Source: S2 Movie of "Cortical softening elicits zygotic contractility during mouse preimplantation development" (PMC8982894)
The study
The authors film living mouse embryos in culture during the cleavage stages, and study periodic cortical waves of contraction: repeated waves of deformation that travel around the surface of the embryo's cells (blastomeres) and come from the actomyosin cortex.

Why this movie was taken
It is part of the basic description of when these waves can be seen. It covers the third cleavage, from the 4- to the 8-cell stage. Three panels side by side are labelled Before division, During division and After division; each is a separate stretch of about 10 min, played together. The paper does not say outright whether all three show the same embryo. Images are transmitted light (the paper calls its embryo films phase contrast), grey, with no fluorescent marker or overlay. No treatment is mentioned; the strain is not given for this movie. One picture every 5 s; the printed clock runs from 0 to 600 s. Scale bar 20 µm.

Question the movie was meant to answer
How does the surface of the cells behave, over seconds to minutes, in each of the three periods, and are periodic waves visible in them?

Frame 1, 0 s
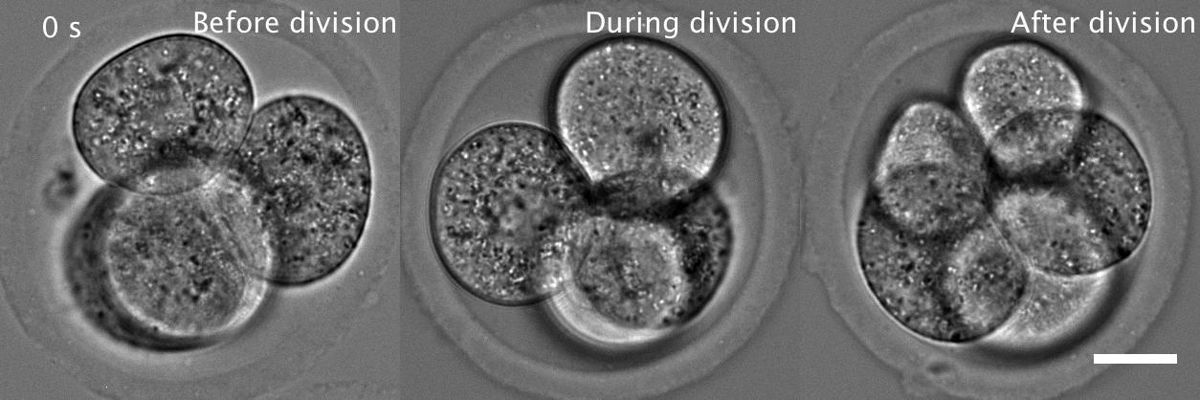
These are cleavage-stage mouse embryos, each a small group of blastomeres inside its zona pellucida, the glycoprotein shell seen as a pale ring. Cleavage splits the egg's cytoplasm without growth, so the 4-cell blastomeres, roughly 40 µm across here, are larger than those in the embryo after division. Under each plasma membrane lies a thin cortex of actin filaments pulled on by myosin II. Its tension rounds the cell, and in mitosis it is reorganised to stiffen the surface and then build the cleavage ring. From other work, when RhoA activation of the cortex is followed by delayed inhibition, contraction can become pulsed and travel as a wave; in 8-cell mouse embryos such waves recur about every minute or two. The movie asks whether they appear before, during or after the third cleavage.

At the start, the cells before division bulge freely with smooth outlines and meet at sharp angles, so cortical tension outweighs adhesion. In the dividing embryo, the uppermost cell is nearly spherical with no furrow, probably in or approaching mitosis. After division, smaller cells overlap in depth and still bulge separately, so the embryo has not compacted. The cortex itself is unlabelled, and one still cannot reveal waves; they must be read from moving outlines.

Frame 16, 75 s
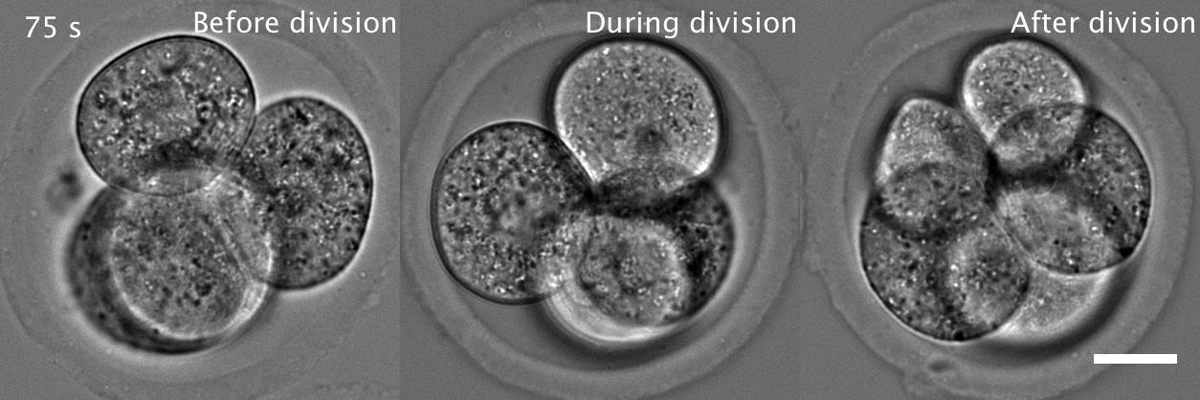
The non-dividing cells are already making small surface movements, but none has yet become a clear travelling wave. In the dividing embryo, the neighbour beside the uppermost cell bulges its lower edge by about 0.7 µm, peaking near 65 s. After division, the large blastomere on the side away from the lopsided cell draws its outer flank in by a few tenths of a micrometre until about 45 s, then pushes it out again. Cortical tension that rises in one patch and drives cytoplasm into another could do this; so could slight rocking. Before division, the two sharply seen cells keep smooth, convex outlines, and the group drifts slightly.

The uppermost cell of the dividing embryo shows no such pulse. It remains rounded, has no furrow, and looks slightly squarer, too small a change to stage it.

After division, the cell beside the topmost one becomes more pointed and lopsided at its free cap. Uneven cortical tension could do this, as could slow settling after cleavage. It has not visibly recovered and repeated; known waves take a minute or more per cycle, so one such interval cannot show periodicity.

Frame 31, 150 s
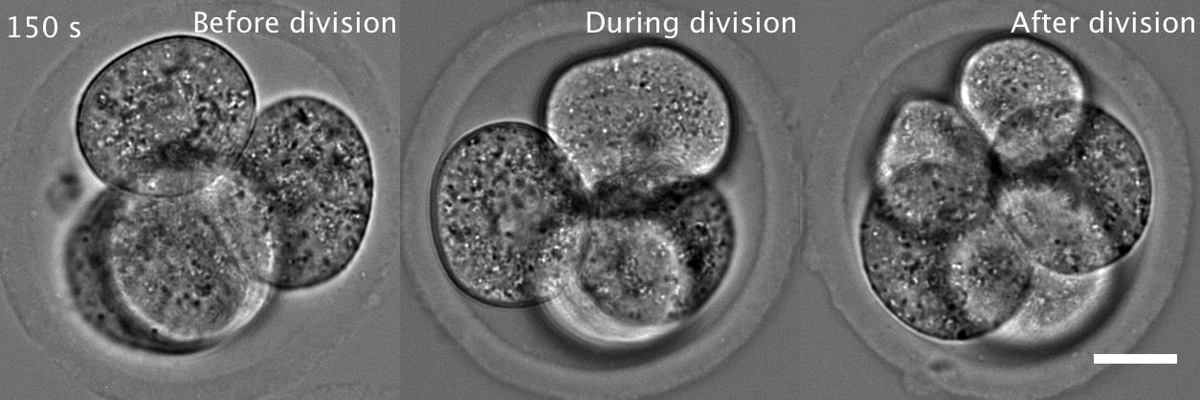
The uppermost cell of the dividing embryo appears to be starting cytokinesis. It lengthens by about 7% parallel to its contact with the cells below and shortens across that axis. Its free surface flattens by about 125 s, then dents inward by 140 s and more clearly at 150 s. Probably anaphase has begun: signals from the spindle activate RhoA at the equator, where myosin II gathers and tightens, while softer poles bulge outward. The furrow shows only on the free side, perhaps because adhesion and neighbours resist it at the contact. This dent deepens in place as the cell lengthens, unlike a passing contraction. The squarer outline at 75 s was therefore probably an early part of this change.

Its neighbours stay round, so the blastomeres are not dividing in step; the side neighbour bulges briefly near 130 s. After division, the large blastomere opposite the lopsided cell draws its flank in near 105 s and out again near 140 s, about 60 s after its last bulge, the first hint of a rhythm. The lopsided cell's cap becomes blunter. Before division, the lower cell pushes its edge out by nearly 1 µm near 140 s, although its outline is out of focus; the others stay steady.

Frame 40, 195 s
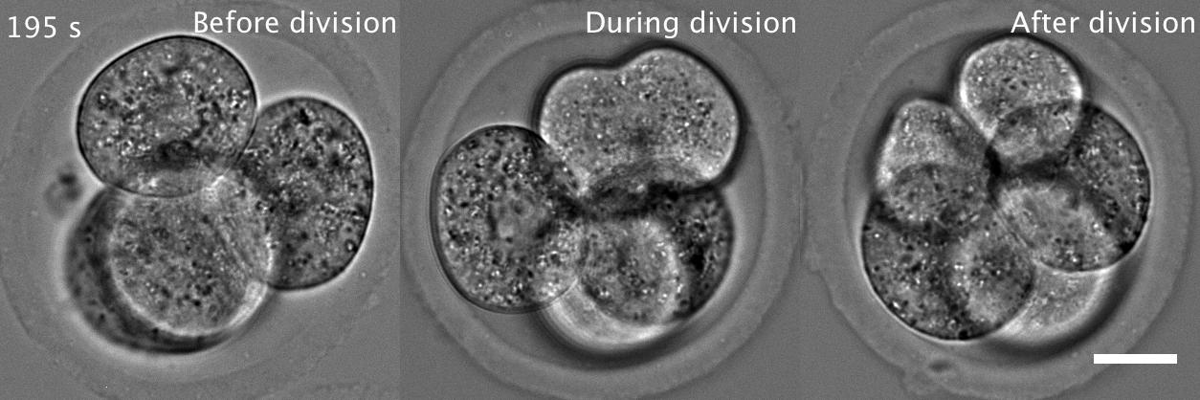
The uppermost cell of the dividing embryo is now clearly in cytokinesis. Its free-side dent deepens steadily in place to a few micrometres without relaxing, as an actomyosin ring tightening at the equator would do; a passing wave should move on or recover. The cell lengthens by about another 6% along its division axis. Cytoplasm pushed from the narrowing equator probably fills the two poles, helped by the pulling apart of the spindle halves.

From about 180 s the contact side also arches inward, so my earlier idea that neighbours block the furrow there now looks wrong: adhesion may only have delayed it, or overlap hid it. The side neighbour's far edge moves outward by more than 1 µm as the dividing cell widens, probably pushed.

After division, the blastomere opposite the lopsided cell pulses again: its lower edge bulges to about 160 s and draws back by roughly 0.7 µm by 190 s. This is now a repeating in-and-out movement, although still small. The lopsided cell's blunt cap becomes more peaked again, a modest change that sets no period. Before division, the two sharply seen cells stay smooth.

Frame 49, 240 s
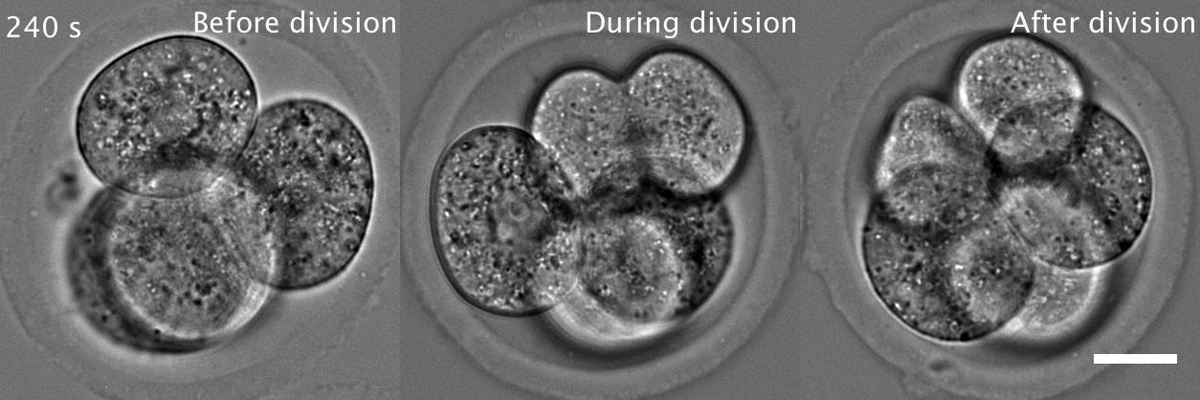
The dividing blastomere keeps constricting. Its free-side furrow narrows from a shallow saddle to a sharp notch, roughly doubling in depth without moving along the surface, while the contact side also indents further. Constriction from both sides supports a ring closing around the whole equator and weakens the idea of a passing contraction. The cell lengthens by about another 6%, and its two halves round up, as expected if the ring displaces cytoplasm into them while cortical tension curves each half. A dark, granule-poor patch persists between the halves; it could be the spindle midzone, but also the furrow seen above or below focus. A broad cytoplasmic bridge remains, so division is incomplete.

The side neighbour contains a pale, nucleus-like area, which would fit interphase and asynchronous division. After division, the blastomere opposite the lopsided cell bulges its lower edge again near 210 s and draws it back by about 1 µm toward 240–250 s, while its upper edge moves the opposite way. Its rhythm continues, and different parts of its surface are out of phase. The lopsided cell's cap stays peaked. Before division, the lower cell's out-of-focus edge bulges slightly near 215 s.

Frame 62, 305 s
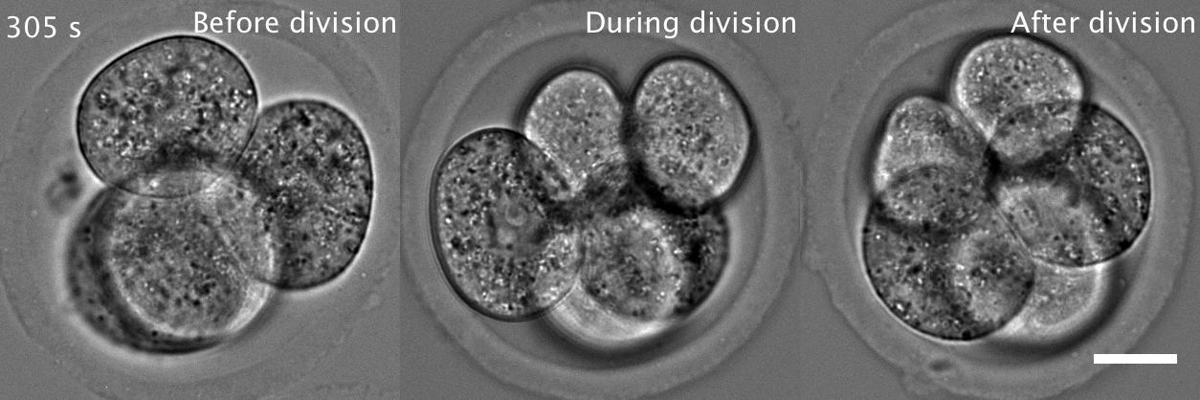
The dividing blastomere has closed most of its equator, and its daughters now look like two separate bodies joined, at most, by a narrow neck. The free-side furrow deepens steadily by about 4 µm from the same site, while the contact side also cuts in, as expected of a tightening actomyosin ring. The halves move apart by a further 6% of the cell's length, and each extends parallel to the cleavage plane as new surface closes off its inner side. The dark central patch becomes a continuous band between them, so it was probably mostly furrow membrane above or below focus rather than spindle midzone. A midbody bridge could persist unseen; abscission cannot be judged here. The side neighbour stops being displaced near 280 s, as the cell stops lengthening, which fits passive pushing.

After division, the blastomere opposite the lopsided cell completes another cycle, its lower edge bulging about 0.7 µm by 280 s and retracting about 1 µm by 305 s. Its upper edge is nearly opposite in phase, out at 255 s and in at 285 s, so contraction is not uniform over the cell. The lopsided cell's cap becomes rounder and broader as its outer shoulder pushes out near 270–290 s. Before division, the lower cell's out-of-focus edge dips near 260 s and returns by 300 s.

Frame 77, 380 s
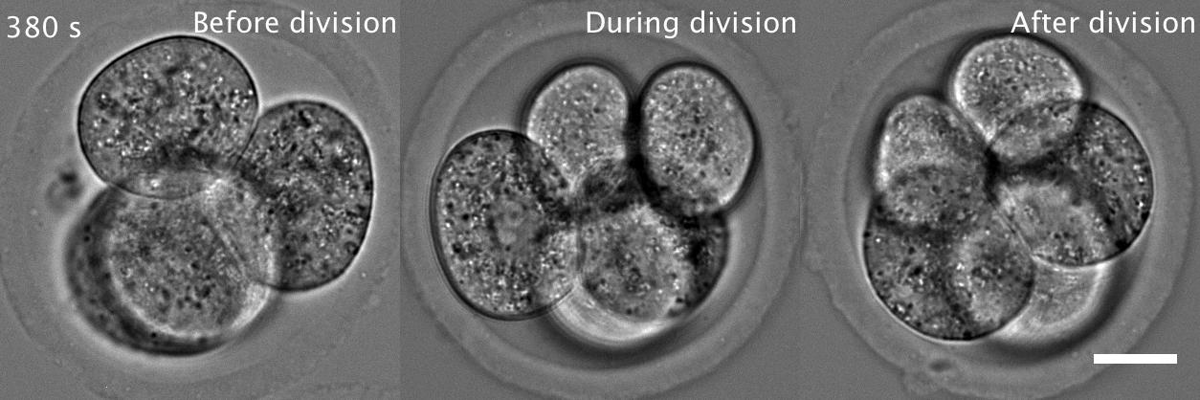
The dividing blastomere has moved from constriction to reshaping its two daughters. They no longer separate by much; instead, their facing surfaces become straighter and more parallel, with the furrow now a narrow dark seam. The daughters also shift in opposite directions along that seam by roughly 1.5–2 µm, so their free ends, uneven at 305 s, become nearly level. The change is gradual, which fits viscous relaxation after ring closure: cortical tension evens out each daughter's curvature while neighbours and the zona probably guide how they settle. Transmitted light cannot show whether the daughters adhere or a midbody persists. The undivided cell below bulges and retracts its rim by up to about 0.8 µm between 320 and 350 s, a candidate pulse outside the dividing pair.

After division, the blastomere opposite the lopsided cell now pulses regularly: its lower edge moves out by about 1.1 µm to 345 s and back by 375 s. Successive bulges since 160 s lie about 50–70 s apart, close to published 8-cell waves, so periodic contractility is well supported in this cell. The lopsided cell's cap stays blunt, its shoulder bulging slightly by 380 s. Before division, the lower cell's faint edge dips again near 350 s.

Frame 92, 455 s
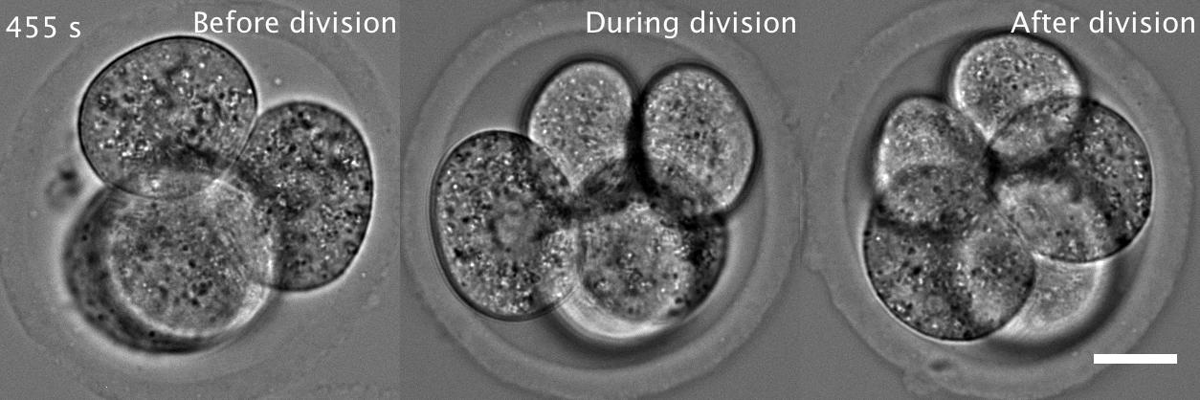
The new daughters are settling, and most of their reshaping is over. Their facing surfaces stay nearly parallel along the dark seam, and their outlines change by only about 1 µm. The daughter farther from the side neighbour edges slightly inward over the cell below, extending the slide seen by 380 s but more slowly. A slowing drift fits viscous relaxation after cytokinesis, with cortical tension and packing inside the zona setting the final positions. Neither daughter shows a repeating deformation, so this movie gives no sign yet that waves begin as soon as the ring closes. The side neighbour keeps its pale, nucleus-like area, still consistent with interphase and asynchronous cleavage.

After division, the blastomere opposite the lopsided cell makes its strongest cycle so far: its lower edge bulges to 415 s and retracts nearly 2 µm by 450 s, just as its upper edge swells outward by about 1 µm. The bulge reaches points along the intervening flank with graded delays, about 35 s from lower to upper edge, as a wave travelling at roughly 1 µm/s would do. Some rocking of the whole cell adds to this, but its local curvature changes too. The lopsided cell's shoulder also draws back by about 0.6 µm by 430 s, then advances again. Before division, the lower cell's faint edge bulges near 440 s.

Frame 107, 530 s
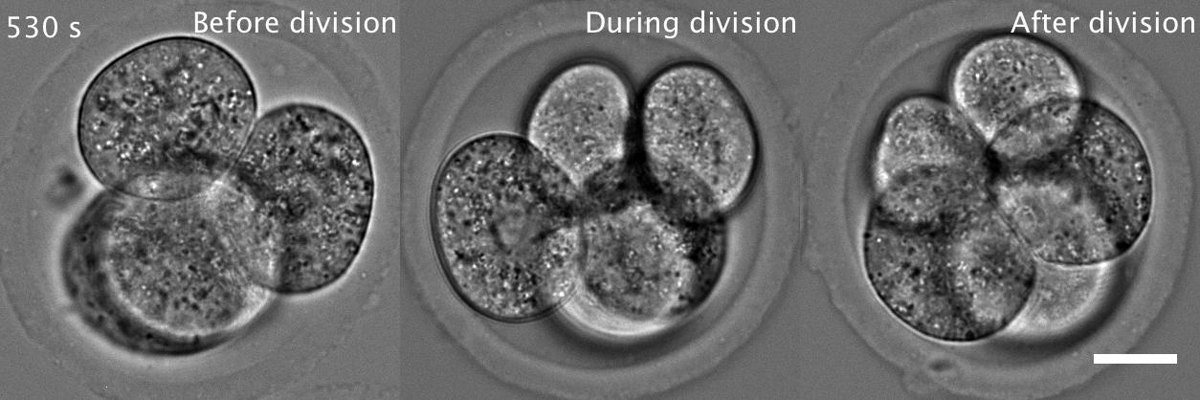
The blastomere opposite the lopsided cell after division continues its contractile rhythm. Its lower edge pushes out by about 1.7 µm from 455 to 490 s, then draws back by about 1.3 µm by 525 s, one turn of the cycle that has run for several minutes. Its upper edge does the reverse, drawn in near 495 s and swelling again by 530 s. A faint ring inside it, perhaps a small nucleus or nucleolus, fades at 490 s and sharpens again by 520 s, so its contents move with the surface. Contraction passing over the cortex, squeezing cytoplasm ahead of it, would explain this better than rotation alone, which would not change local curvature. The lopsided cell's shoulder draws in by about 0.4 µm by 505 s and advances by 530 s, weaker but at a similar pace.

In the dividing embryo, the daughters' seam widens slightly at its free end as their facing surfaces curve away, with little sign of strong new adhesion and no pulse in either daughter. The undivided side neighbour does move, its lower edge reaching outward near 515 s. Before division, the lower cell's out-of-focus edge dips near 480 s and bulges by 0.5–1 µm near 535 s; the other two cells stay smooth, with slight drift.

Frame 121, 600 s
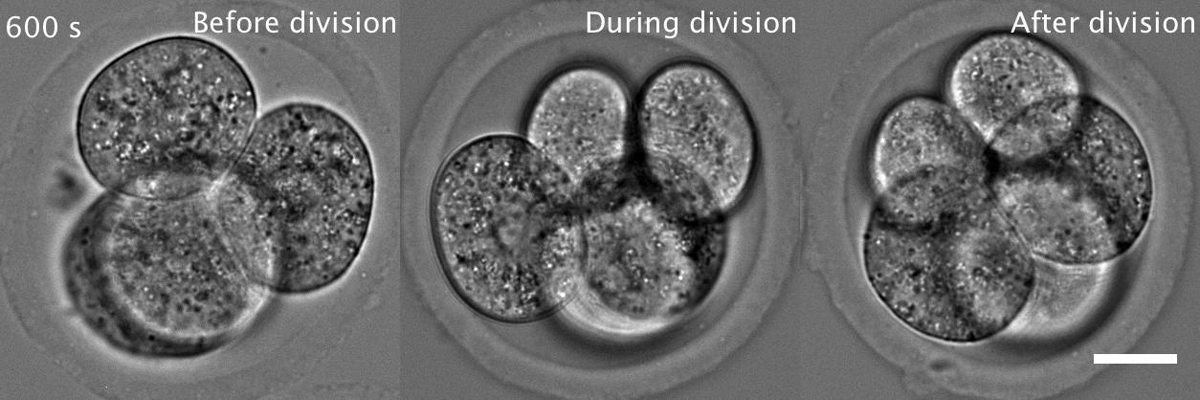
The blastomere opposite the lopsided cell completes another contraction cycle after division, and the rhythm is now well established. Its free lower edge bulges by about 1 µm until about 560 s and draws back by 590–600 s, roughly 70 s after the 490 s peak; its bulges since 160 s average one every 67 s. The internal ring blurs and sharpens with it, so cytoplasm and contents shift as cortical tension rises elsewhere and relaxes. Its upper edge again moves in antiphase, in at 565 s and out by 600 s. Steady recurrence rules out one-off settling; some rocking contributes. The interval fits published 8-cell waves. The lopsided cell's cap draws in near 575 s and rounds again.

In the dividing embryo, the daughter beside the side neighbour draws its free end back by about 1 µm while the outer daughter rises slightly, partly undoing their earlier slide. The seam stays about as wide as at 530 s. This is probably slow settling, and neither daughter pulses. The side neighbour's lower edge draws in by about 0.9 µm by 570 s, so the cell that did not divide is the more active. Before division, two cells stay smooth, while the lower cell's faint edge dips near 575 s.

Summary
Each blastomere carries an actomyosin cortex whose tension rounds it; locally stronger pulling can pulse the surface or tighten into a cleavage ring. In the dividing embryo, the uppermost cell starts nearly spherical, flattens at about 125 s and dents by 150 s. The furrow deepens from both sides, leaving two bodies joined at most by a narrow neck by 305 s, as a closing equatorial ring would do. The daughters then straighten along their seam, slide slightly until about 380 s and settle, with a partial slide back by 600 s. Neither pulses, while their undivided neighbours show small, irregular bulges.

After division, one blastomere, opposite the lopsided cell, contracts rhythmically. Its lower edge bulges and retracts about every 67 s, at 160, 210, 280, 345, 415, 490 and 560 s, by about 0.7 µm at first and 1–2 µm later, while its upper edge moves nearly in antiphase. The lopsided cell pulses more weakly. Before division, two cells stay smooth apart from slight rocking, but the lower, out-of-focus cell's edge undulates by 0.5–1 µm. The later embryo remains uncompacted, and the cortex itself is never seen directly.

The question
The movie largely answers this. Before division, surface movement is weak: the two sharply seen cells barely deform, and the lower cell undulates irregularly, roughly every 75–140 s (140, 215, 300, 440, 535 s), which probably reflects weak waves but is blurred by defocus. During division, the dividing cell changes a great deal but in one direction: rounding, furrowing and settling (0, 150, 305, 455 s). No periodic wave shows on it or its daughters by 600 s, although the furrow could hide small pulses; its neighbours keep moving. After division, a periodic wave is clear in one blastomere, with seven bulges about 67 s apart. The delay grows along its flank to about 35 s from lower to upper edge, as for a wave moving at roughly 1 µm/s. Part of the movement is rocking, but local curvature also changes about twice as much as in three smooth cells compared. One embryo per period cannot say how general this is.

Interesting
1. The side neighbour's far end is pushed about 4 µm away as the upper cell divides, moving from about 100 to 280 s while that cell lengthens, and stays there at 600 s. Division may lastingly repack neighbours. The displacement is clear; passive pushing is likely, but rotation could contribute. Three-dimensional membrane imaging, with furrowing blocked in one cell, would test this.

2. Only one visible blastomere divides in 10 min. Its undivided neighbours bulge and retract by about 0.5–1 µm (65, 130, 195, 320, 515 s), while it and its daughters do not pulse. Mitosis may silence the waves cell by cell, perhaps because the mitotic cortex is stiffer or its RhoA is drawn to the ring. Confidence is moderate, because the dividing cell also shoves its neighbours. A RhoA sensor with a histone reporter would show whether waves stop at mitotic entry and when they resume.

3. After division, one blastomere pulses strongly and its excursions grow, the lopsided cell pulses weakly (385, 465, 530 s), and another hardly moves. Each blastomere may run its own rhythm, perhaps strengthening with time since its division. The difference between cells is clear; the cause is a guess, since packing and focal plane also differ. Myosin II imaging in isolated and intact blastomeres of known age would distinguish these.

